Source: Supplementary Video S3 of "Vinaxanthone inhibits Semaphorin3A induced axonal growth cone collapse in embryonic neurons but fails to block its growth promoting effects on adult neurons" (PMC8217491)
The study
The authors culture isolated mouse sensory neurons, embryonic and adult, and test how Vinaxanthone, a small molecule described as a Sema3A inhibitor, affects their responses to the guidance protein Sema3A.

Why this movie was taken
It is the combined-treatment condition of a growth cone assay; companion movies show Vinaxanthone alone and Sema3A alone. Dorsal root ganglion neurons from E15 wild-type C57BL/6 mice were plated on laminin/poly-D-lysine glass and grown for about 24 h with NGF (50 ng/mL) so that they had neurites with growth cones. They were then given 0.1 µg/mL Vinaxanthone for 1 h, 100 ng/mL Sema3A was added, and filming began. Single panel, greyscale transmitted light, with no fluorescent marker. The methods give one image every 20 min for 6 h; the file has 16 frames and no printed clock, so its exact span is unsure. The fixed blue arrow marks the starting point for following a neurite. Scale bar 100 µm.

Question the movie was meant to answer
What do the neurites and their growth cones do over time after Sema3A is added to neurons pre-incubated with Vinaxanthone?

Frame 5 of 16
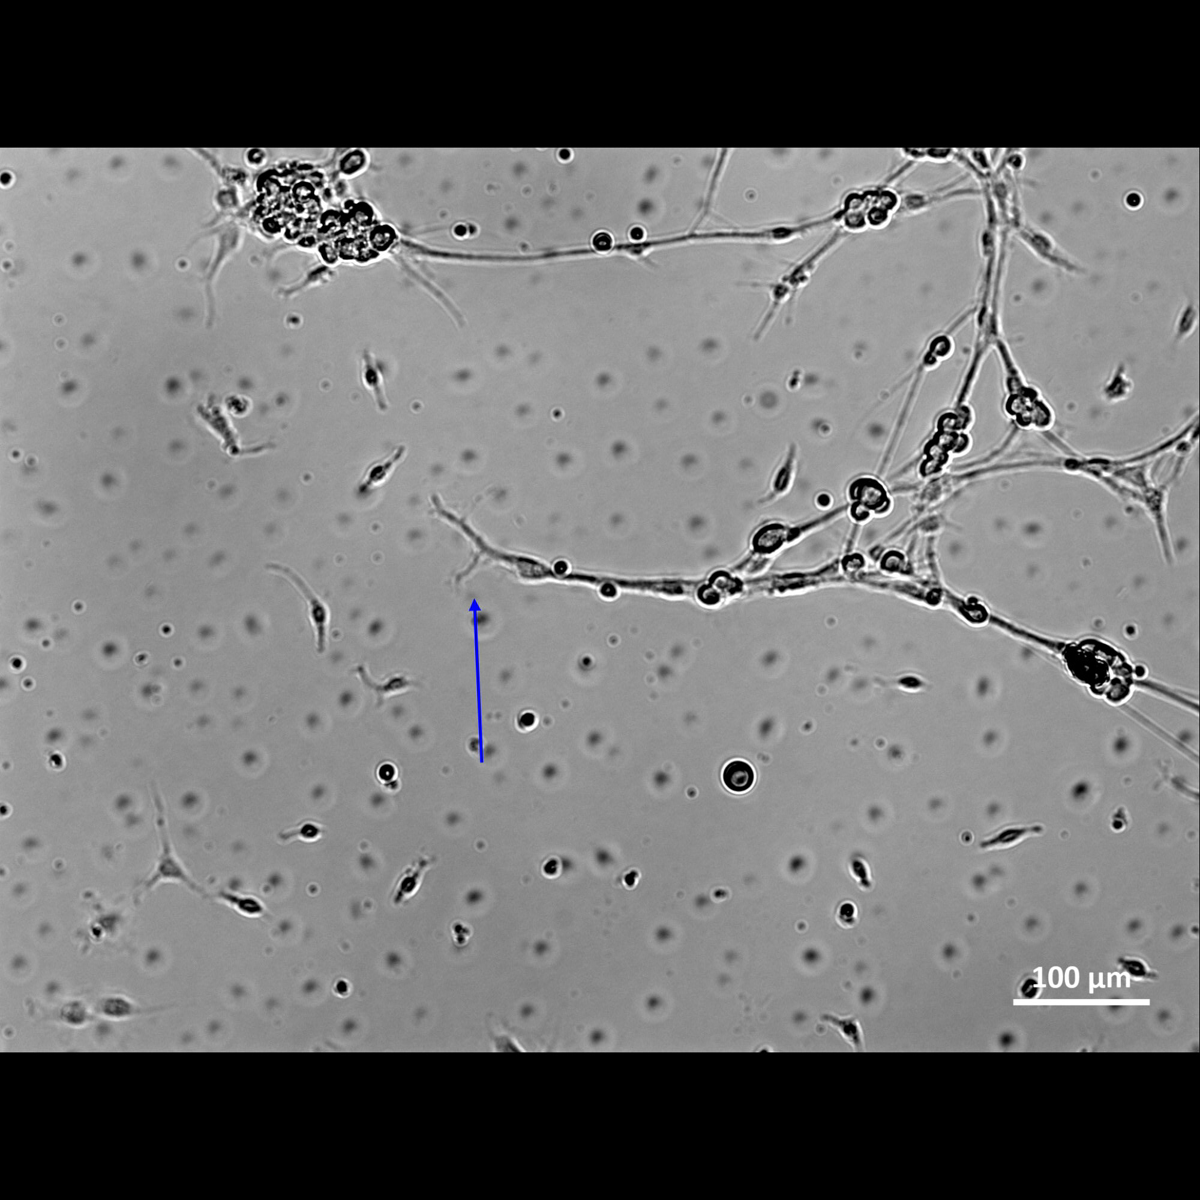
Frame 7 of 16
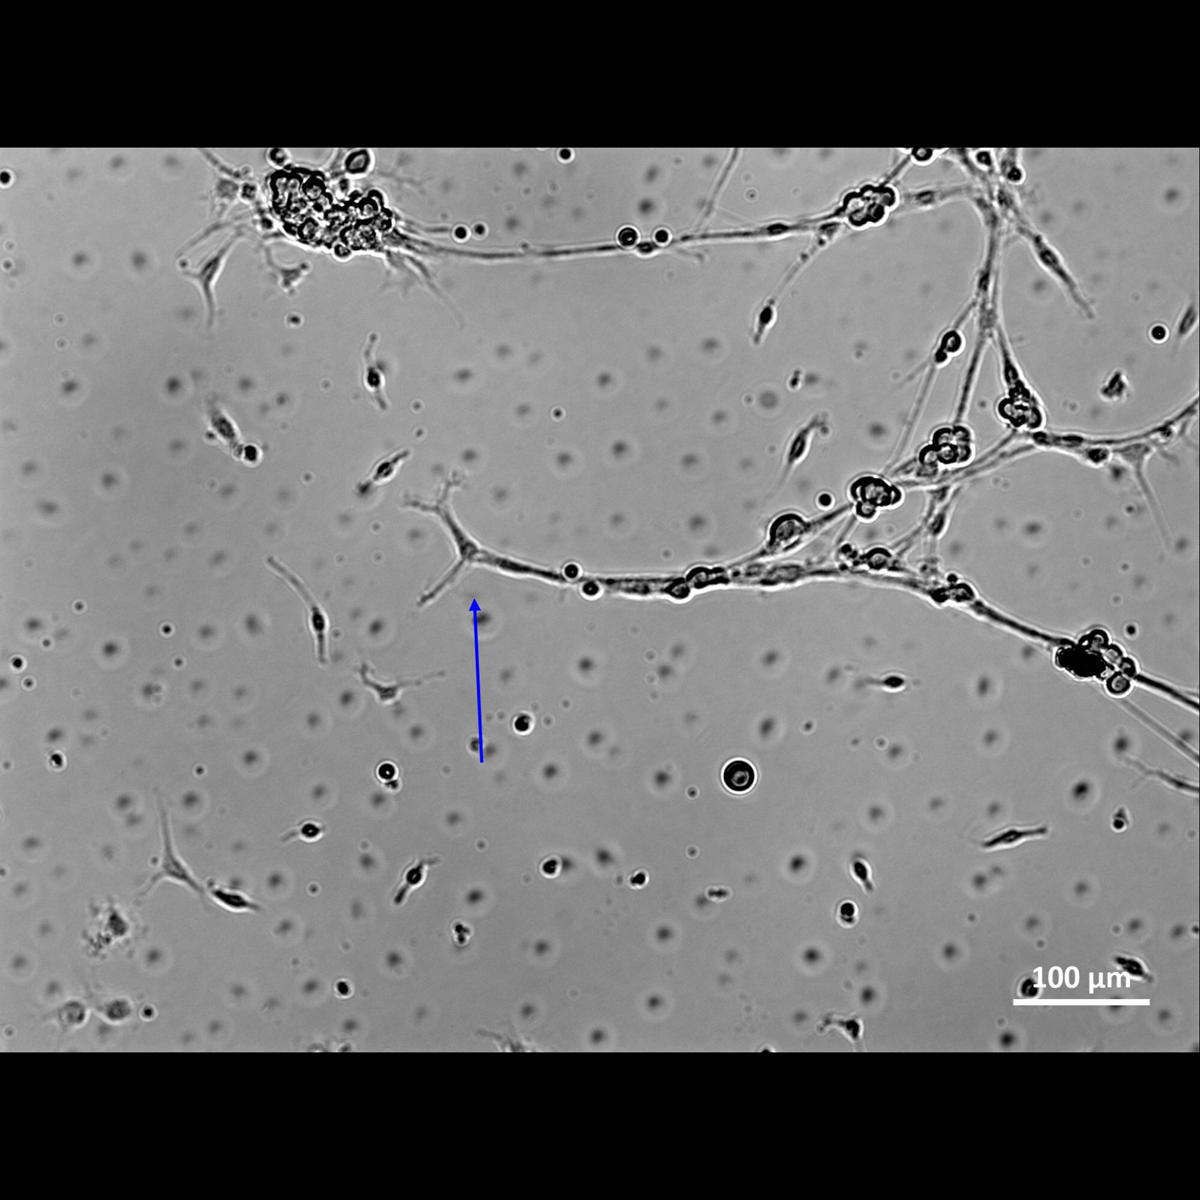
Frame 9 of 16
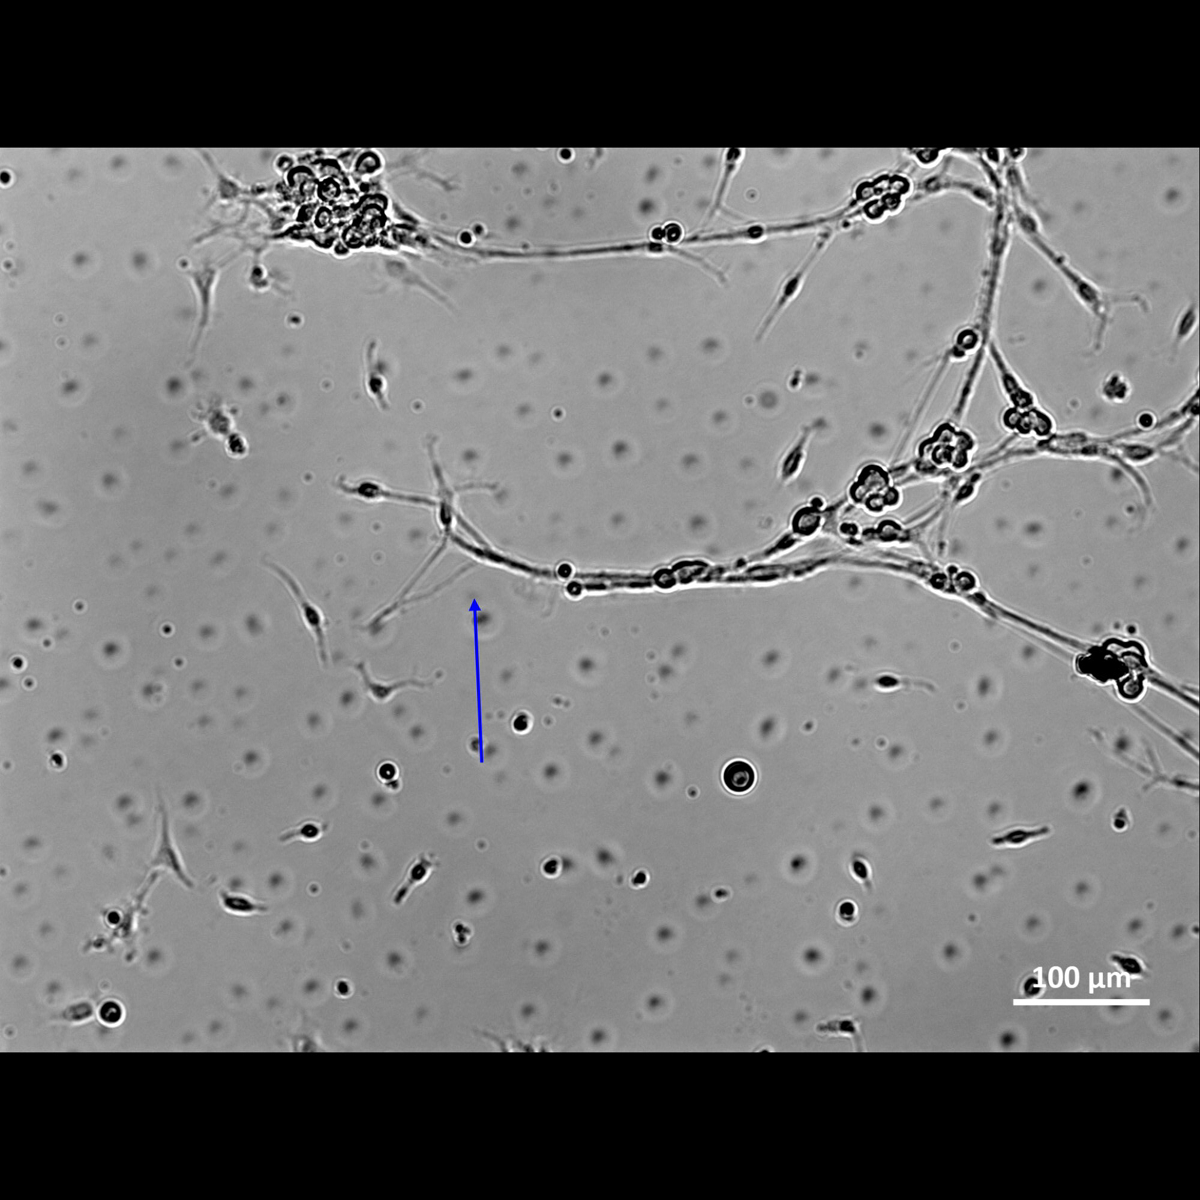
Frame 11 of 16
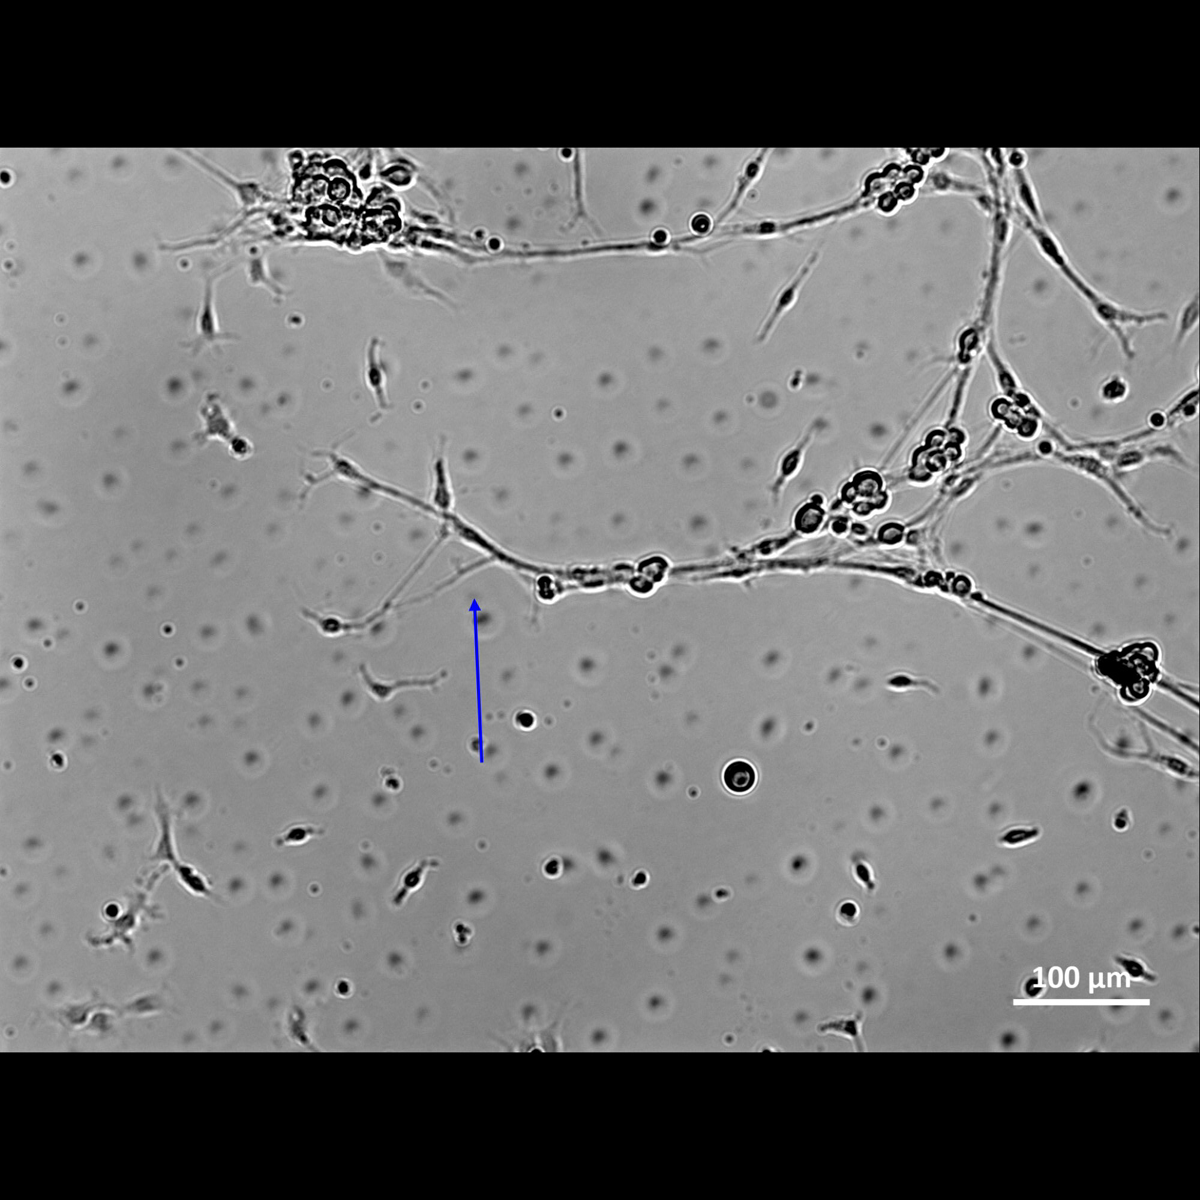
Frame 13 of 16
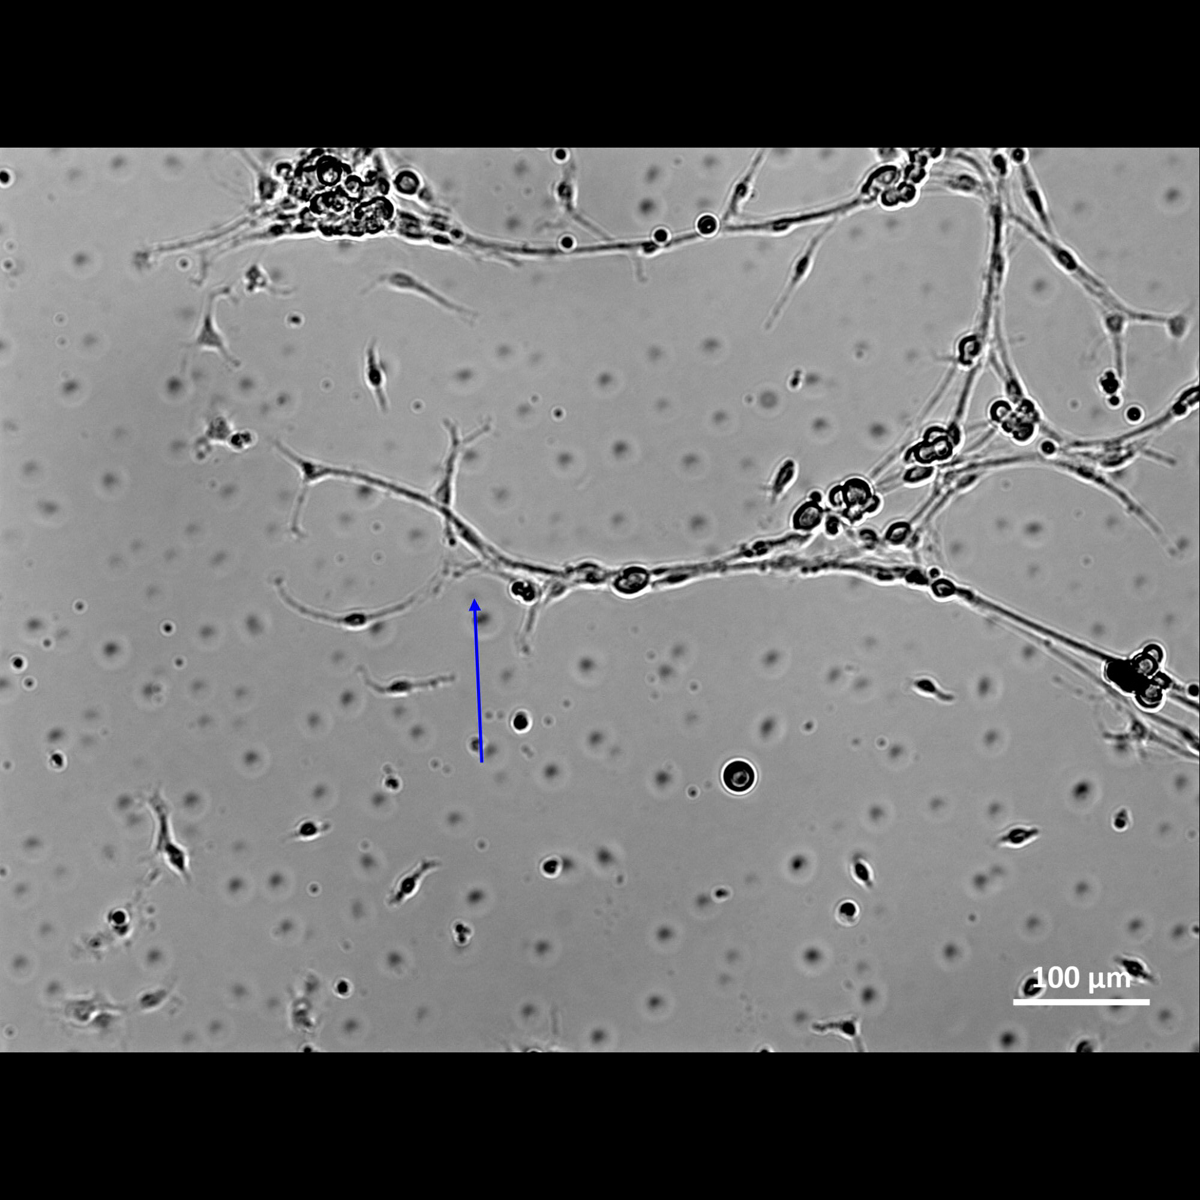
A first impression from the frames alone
The shaft's cell bodies move toward the front after an early phase of pure tip advance, so later extension may partly be towing. In frames 1-5 the neuronal bodies on the shaft stay nearly in place while the tip advances, as expected for elongation at the tip. From about frames 5 to 12 the paired neuronal body on the shaft shifts roughly 60 µm toward the front and then stops. A small dark body nearer the tip also moves forward by some 30 µm, mostly between frames 9 and 13. Two bodies moving the same way suggest that the shaft is being pulled or is translocating in bulk, perhaps by traction from the spindle cells that join the front. This matters because towed length can grow without active growth cones, so late length gain would not directly report protection from Sema3A. The bodies could instead be crawling independently.

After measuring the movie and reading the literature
Cell bodies probably crawl along nerve bundle
Some cell bodies on a growing nerve bundle slide 30-75 micrometres toward its front, but others on the same network stay or go backward, and in a companion movie two cells travel along a fibre whose own fixed mark stays still, so ordinary cell migration is more likely than towing, although towing could not be tested directly in this movie.

First, the limit. Whether the shaft of this bundle was towed needs a fixed mark on the shaft. The movie offers none: texture matching recovered an artificial shift but gave mixed answers on the real shaft. So what follows weighs indirect evidence.

The movement reported by the first reader is real. After removal of a small opposite stage drift, the pair of bodies advances 13 µm in frames 1-5, 58 µm in frames 5-12 and 77 µm by frame 13, then slips back 9 µm. Two small round bodies, A and B, advance 33 and 36 µm in frames 9-13. A floor mark stays within 0.5 µm.

Two bodies moving alike is weak evidence for pulling, because they were chosen. Of six bodies tracked, three moved forward by more than 5 µm in frames 5-9 and four in frames 9-13. The upper soma went 27 µm backward in the first window, and A stayed while B moved on the same shaft. Body K went forward and later returned. Some measurements favour towing: the pair and B correlate at 0.61, fork, pair and B advance 26-32 µm together in frames 5-9, and several texture windows agree in frames 9-10. In frames 9-13 the fork gains only 2-3 µm along the shaft while three bodies gain more than 30, but it also slides about 17 µm sideways, so it is no fixed reference.

The clearest evidence is in S1, Vinaxanthone without Sema3A. Both bodies followed there, one soma and one dark cell, move toward the front. The soma covers about 177 px, while one swelling on the same shaft stays within about 20 px and the dark cell crosses it. One movie and one good mark show that bodies can travel along an untowed shaft; they do not prove it for S3. In S2, with Sema3A, tracking was poor: one of five bodies appears to move roughly 16 µm tipward and two moved about 5 µm back.

Independent crawling is thus the likelier account, about 70%, with zippering in the background and a brief local pull possible. Cell identity and force were not tested.

The paper does not discuss the movement; Figure 1C shows it without comment, and Figure 1D counts growth cone collapse, which towing would not enter. Cells migrating along growing axons are well described, most closely in PMC3241675. What remains is a caution: bodies on a bundle are not safe marks for shaft movement.

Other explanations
1. Towing or bulk translocation of the shaft: about 15% as the main cause; a brief local share is possible.
FOR: pair-B correlation 0.61; fork, pair and B advance together in f5-9; texture agreement in f9-10; the pair's 19-24 µm/h (if 20 min/frame) is near published bulk flow of 13-18 µm/h.
AGAINST: A and U do not follow in f5-9; the fork gains only 2-3 µm along the shaft in f9-13 while three bodies gain 32-36; the S1 shaft mark is still. Needed test (shaft marks, cut) cannot be run here.

2. Network tightening/zippering dragging bodies: about 14% as the main cause, likely as a background.
FOR: clusters come together, U moves toward them, branch angle closes, shaft straightens; the fork slides sideways.
AGAINST: the pair moves away from those clusters.

3. Drift, focus or splicing: <1%; drift is small, opposite and removed.

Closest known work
Nearest, opened in part: PMC3241675, time-lapse of Schwann cells migrating along NGF-grown mouse sympathetic axons. Same kind of movement; different ganglion, explants, no Sema3A. What is left as new here is only the setting.
PMC3445819 (opened in part): Schwann cells migrate along elongating sympathetic axons without GDNF signalling. Same behaviour, different question.
PMC5544698 (opened in part): bulk forward movement of microtubules and docked mitochondria in chick sensory axons; the established form of the first reader's idea, with shaft markers that this movie lacks.
PMC3222678 (opened in part): somata of cultured central neurons migrate and cluster as neurites bundle, possibly via tension. Different neurons.
PMC5478281 (opened in part): axon zippering and network coarsening in mouse olfactory cultures; matches the branch closure.
PMC8173108 (abstract only): embryonic dissociated mouse DRG cultures contain Schwann cell precursors.

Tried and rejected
- Column-minimum kymograph: bare shaft unreadable.
- Straightened-shaft matching: recovers a known 9 px shift, but real shaft texture decorrelates, the path jumped strands in f3-5, and smooth stretches are ambiguous. Inconclusive.
- Claim that the fork is still in f9-13: rejected after the closer reading; narrowed to little advance along the shaft axis.
- Lower branch junction as a mark: zippering moves it.
- S1 thickness peak in f1, f2, f5, f6 unreliable. S1 kept in pixels, scale not confirmed.
- S2 automatic tracking: floor spot 0 px, but bodies match poorly (minimum 0.24-0.45). The two with the steadier matches moved about 8 px (5 µm) away from the tip; a third moved 26 px (16 µm) tipward and by eye did shift early, then was lost. My earlier 'nothing in S2' is withdrawn.

